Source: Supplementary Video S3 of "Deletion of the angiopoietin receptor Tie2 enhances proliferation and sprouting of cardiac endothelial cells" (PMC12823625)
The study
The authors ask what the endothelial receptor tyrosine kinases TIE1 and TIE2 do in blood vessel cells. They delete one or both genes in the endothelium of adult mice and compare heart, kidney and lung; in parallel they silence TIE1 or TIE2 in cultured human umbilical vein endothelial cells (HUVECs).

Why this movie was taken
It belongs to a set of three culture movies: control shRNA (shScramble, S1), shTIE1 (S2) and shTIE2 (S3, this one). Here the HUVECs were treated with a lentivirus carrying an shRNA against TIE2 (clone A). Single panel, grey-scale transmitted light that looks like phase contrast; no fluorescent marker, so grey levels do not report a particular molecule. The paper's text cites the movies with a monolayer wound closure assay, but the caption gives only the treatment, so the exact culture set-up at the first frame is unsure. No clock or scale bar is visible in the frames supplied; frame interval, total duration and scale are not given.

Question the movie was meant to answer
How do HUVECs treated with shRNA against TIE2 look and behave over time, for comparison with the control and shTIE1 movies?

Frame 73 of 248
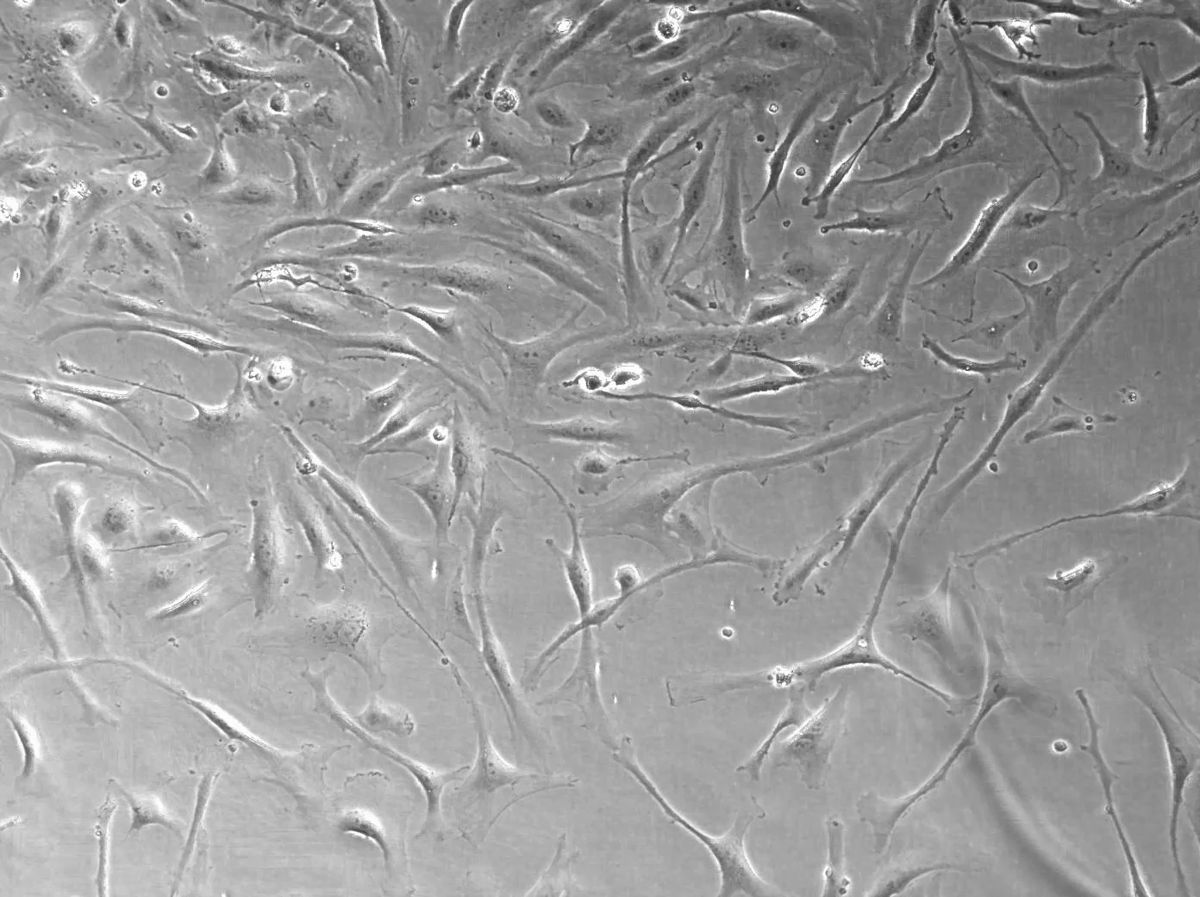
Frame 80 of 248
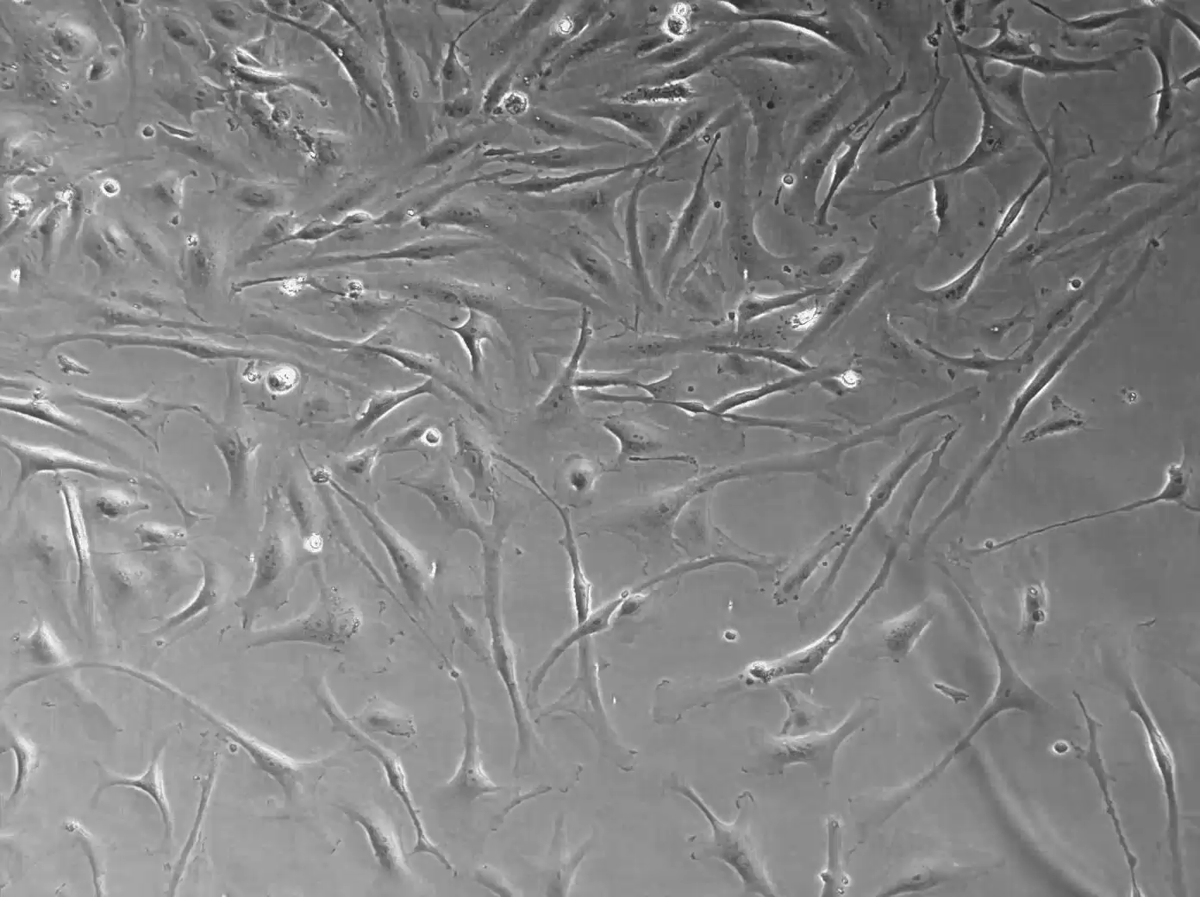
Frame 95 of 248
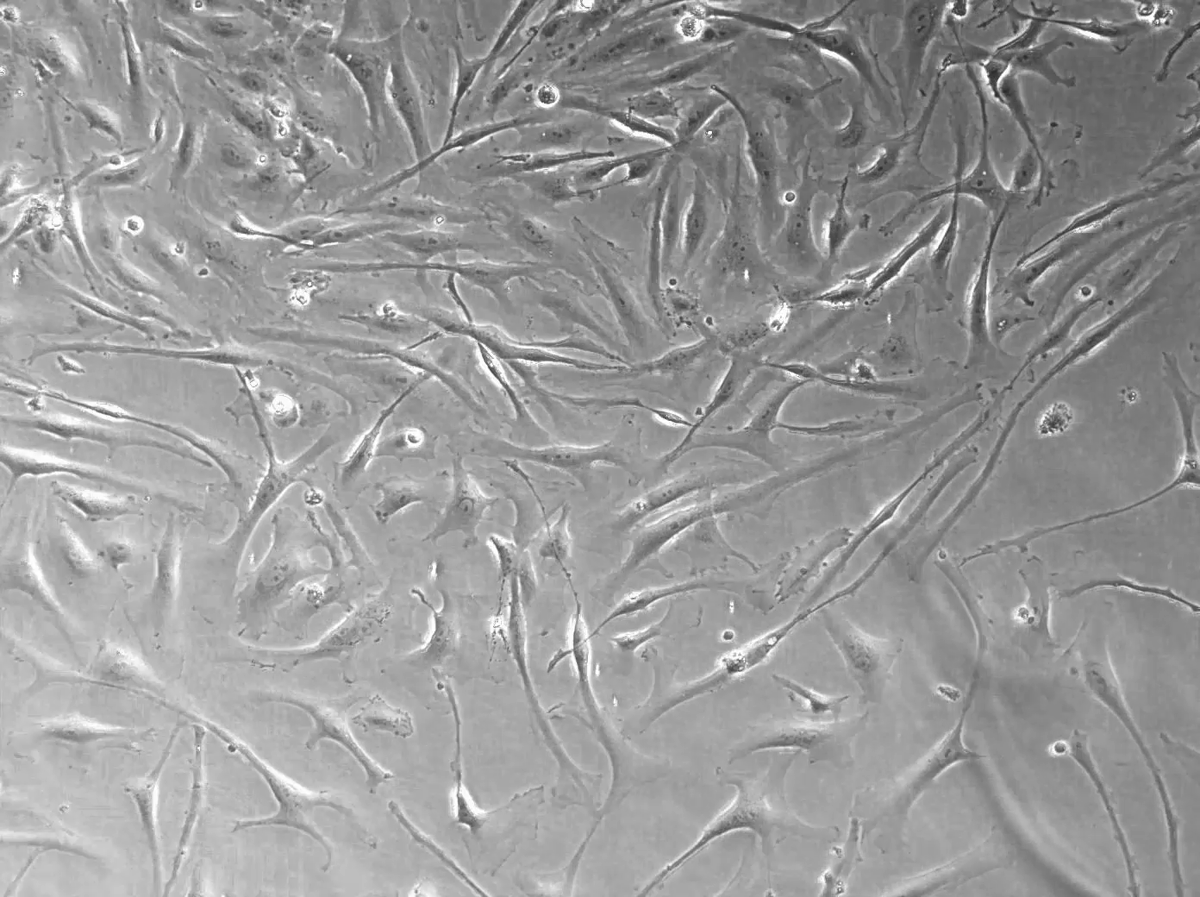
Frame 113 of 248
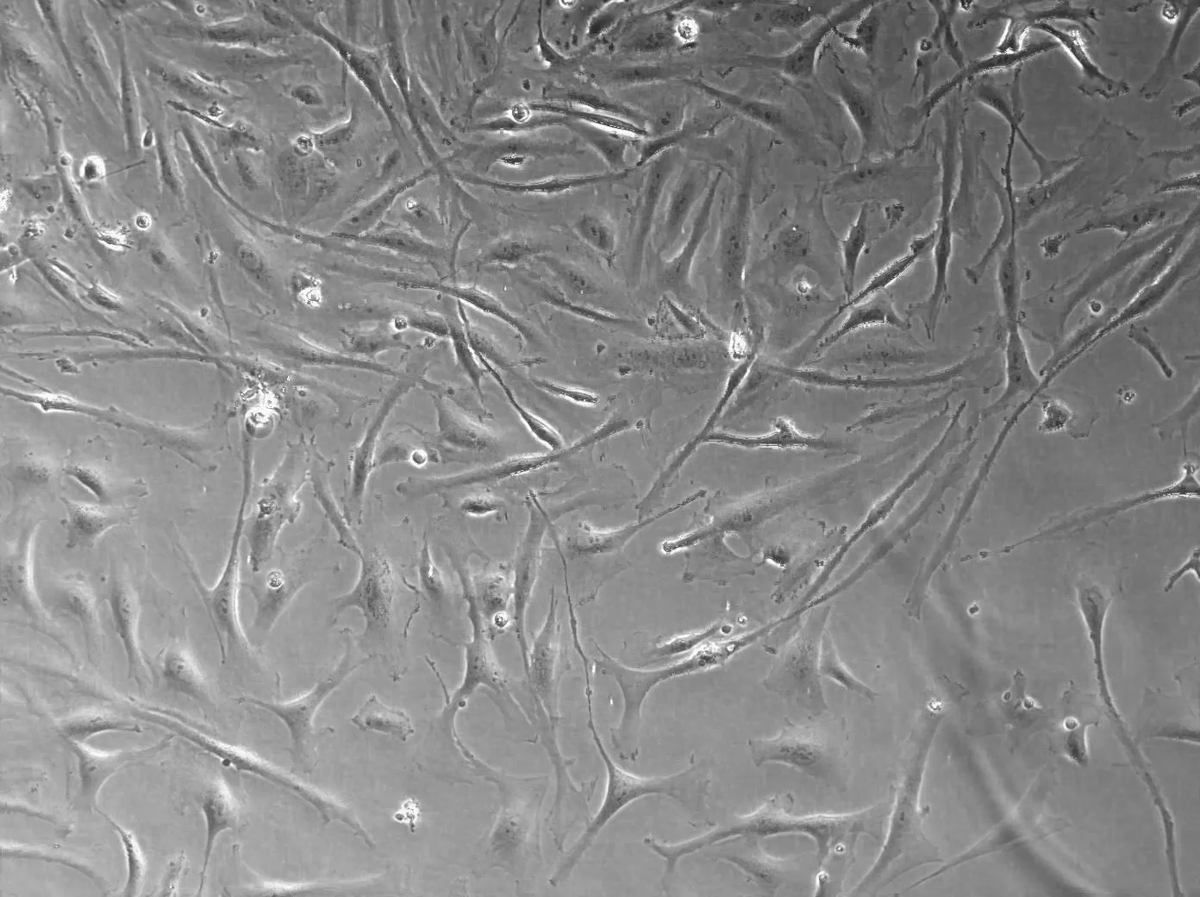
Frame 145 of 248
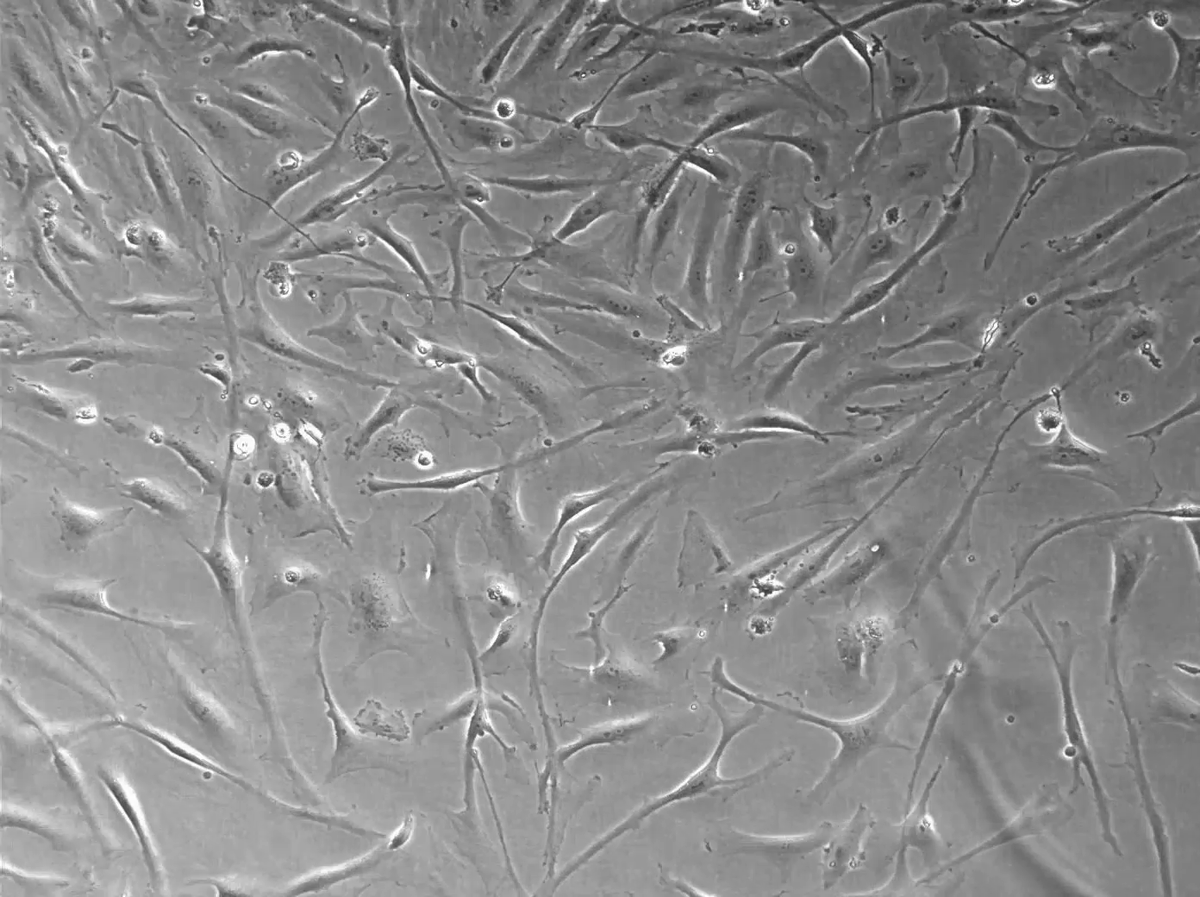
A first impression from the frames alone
A severed tail tip survives as a compact, angular cell fragment for over 100 frames. Notes 5 and 6 describe this tail thinning and snapping, leaving 'a small fragment', but do not follow it. In the sheets, a small dark angular body with a crinkled outline sits where the tail tip was anchored. It recurs at almost the same place in frames 78, 80, 85, 92, 95, 99, 106, 113, 120, 142, 163, 170, 176 and 184. I cannot recognise it with confidence after that. Remnants of the very long beaded thread (note 9) were short-lived, so this piece is unusually durable. Other work shows that anucleate cytoplasts can stay adherent, keep a working actin cortex and even crawl, and that migrating cells shed membrane-bound material from retraction fibres. My inference is that a tail with over-stable adhesions was cut off as a sealed cytoplast. If TIE2 silencing strengthens rear integrin adhesion, such shedding could be more frequent, but this movie cannot show that. Dead debris stuck to the matrix is the main alternative.

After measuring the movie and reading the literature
A snapped-off cell tail persists for hours
When one crawling blood-vessel cell tore away from its stuck tail, the tip stayed behind as a separate piece that shrank slowly, was nudged by neighbours and had rounded up about 16 hours later, but nothing in the movie shows that it was alive or that loss of TIE2 caused it.

Whether the severed piece was alive, and whether TIE2 loss matters, could not be tested: there are no dyes, one movie per treatment, and the only vitality measure tried did not separate the fragment from an inert body or an attached cell.

What is seen is one event. At frames 65-71 a migrating HUVEC in the shTIE2 movie has a long tail across a gap at the left edge. At 73-75 the tail is a beaded thread ending in a dark tip, and by 76-78 the thread has parted while the nucleus-bearing body moves away. The first reader placed and described it correctly.

It lasts. The file holds 150 distinct images in 248 frames, matching the stated 15 min for 38 h. From 78 to 183 is 64 intervals, about 16 h. A rounded successor can be followed to about 243, less surely after a cell crosses it near 191-201.

It is not unchanging. Dark area fell from 176 to about 100 px and length from 38 to 23 px between 78 and 121, while it hardly moved. From 123 to 156 neighbouring tails touched it, a thread joined it, and it grew and shifted by about 20 px, part of which may be field movement. It stayed angular to about 150, turned refractile from about 165 and was a bright ball at 185. It showed no lamella or crawling while isolated. 'Survives' therefore means persists. A sealed cytoplast is plausible but inferred.

Long persistence is the exception: 1 of 4 remnants recognised. In the same movie a tip near (935,695), severed at 78-80, rounds by 106-110, about 4 h, after a neighbour touches it. A thread near (984,554) breaks at about 100-106 and is a small ball by about 130, also about 4 h. One smaller remnant in shTIE1 rounds within about 2 h. None was recognised in the control. All 4 ended rounded. The census was insensitive and densities differ, so three, one and none are not rates, and the shTIE1 case counts against a TIE2-specific event.

The paper uses the movies for elongation and length-to-width ratio; the passages and legends read mention no fragments. Fig. 1 was viewed; the Fig. S4 image was not. The nearest paper opened describes HUVECs snapping from their stuck rear during Bartonella infection. TIE2-silenced cells are known to elongate with prominent beta1-integrin adhesions. What remains is one long-followed remnant in uninfected cells: a further case of a known event.

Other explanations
1. Dead or inert tail debris stuck to the plastic (0.45). For: no protrusion while isolated, little movement at 78-121, patch correlation like an inert body. Against: steady compaction, then rounding to a refractile ball over hours, suits late loss of integrity or adhesion, though slow passive collapse also fits.
2. A small whole cell (0.02). Against: birth from a tail is seen.
3. Artefact or repeated frames (below 0.01). Duplicates inflate '100 frames' to 64 real intervals, but the object spans all distinct images.
4. Late shape change caused by neighbours (about 0.7 for 123-156). Tails touch it and a thread joins it at 128-130, so growth at 133-145 may be overlap or added material.
5. TIE2 loss causes it through over-stable adhesions: cannot tell. Three remnants in S3, one in S2 and none in S1 is not a rate, because cell density and tail number differ and the search was insensitive; the shTIE1 case counts against a TIE2-specific event.

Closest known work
NEAREST, opened by passages: PMC4063953. Bartonella-infected HUVECs elongate until the thin link between cell body and attached rear breaks. Same: cell type, severing mode, time-lapse. Left as new: one remnant in uninfected, shRNA-treated HUVECs followed for about 16 h; I did not establish how long fragments last in that paper, so even this may not be new.
PMC4316742, opened by passages: TIE2-silenced endothelial cells elongate, with stress fibres and elongated active beta1-integrin adhesions. A possible reason for firm tails; no severed fragments in the passages read.
Not opened, search text only: PMC11906356 blebbisomes, large nucleus-free actively blebbing vesicles (active blebbing not shown here); PMC12341899 enucleated cells migrate; PMC12226421 HUVEC migrasomes.

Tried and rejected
Two wrong candidates were inspected first: a flat cell beside the refractile clump near (320,410) and a small crinkled cell near (395,735). Both exist before the snap. Whole-field drift correction was dropped because moving cells dominate it; a scratch was tracked instead. Patch correlation did not separate inert from live objects. The first dark-area segmentation picked up neighbours and was redone. Three automatic censuses were not used for rates: a check missed the target, 21 failed to finish, 24 held it for 7 images only. A remnant-like bead pair in S2 near (793,620) was not counted, because a round particle already sat there before the tail left.

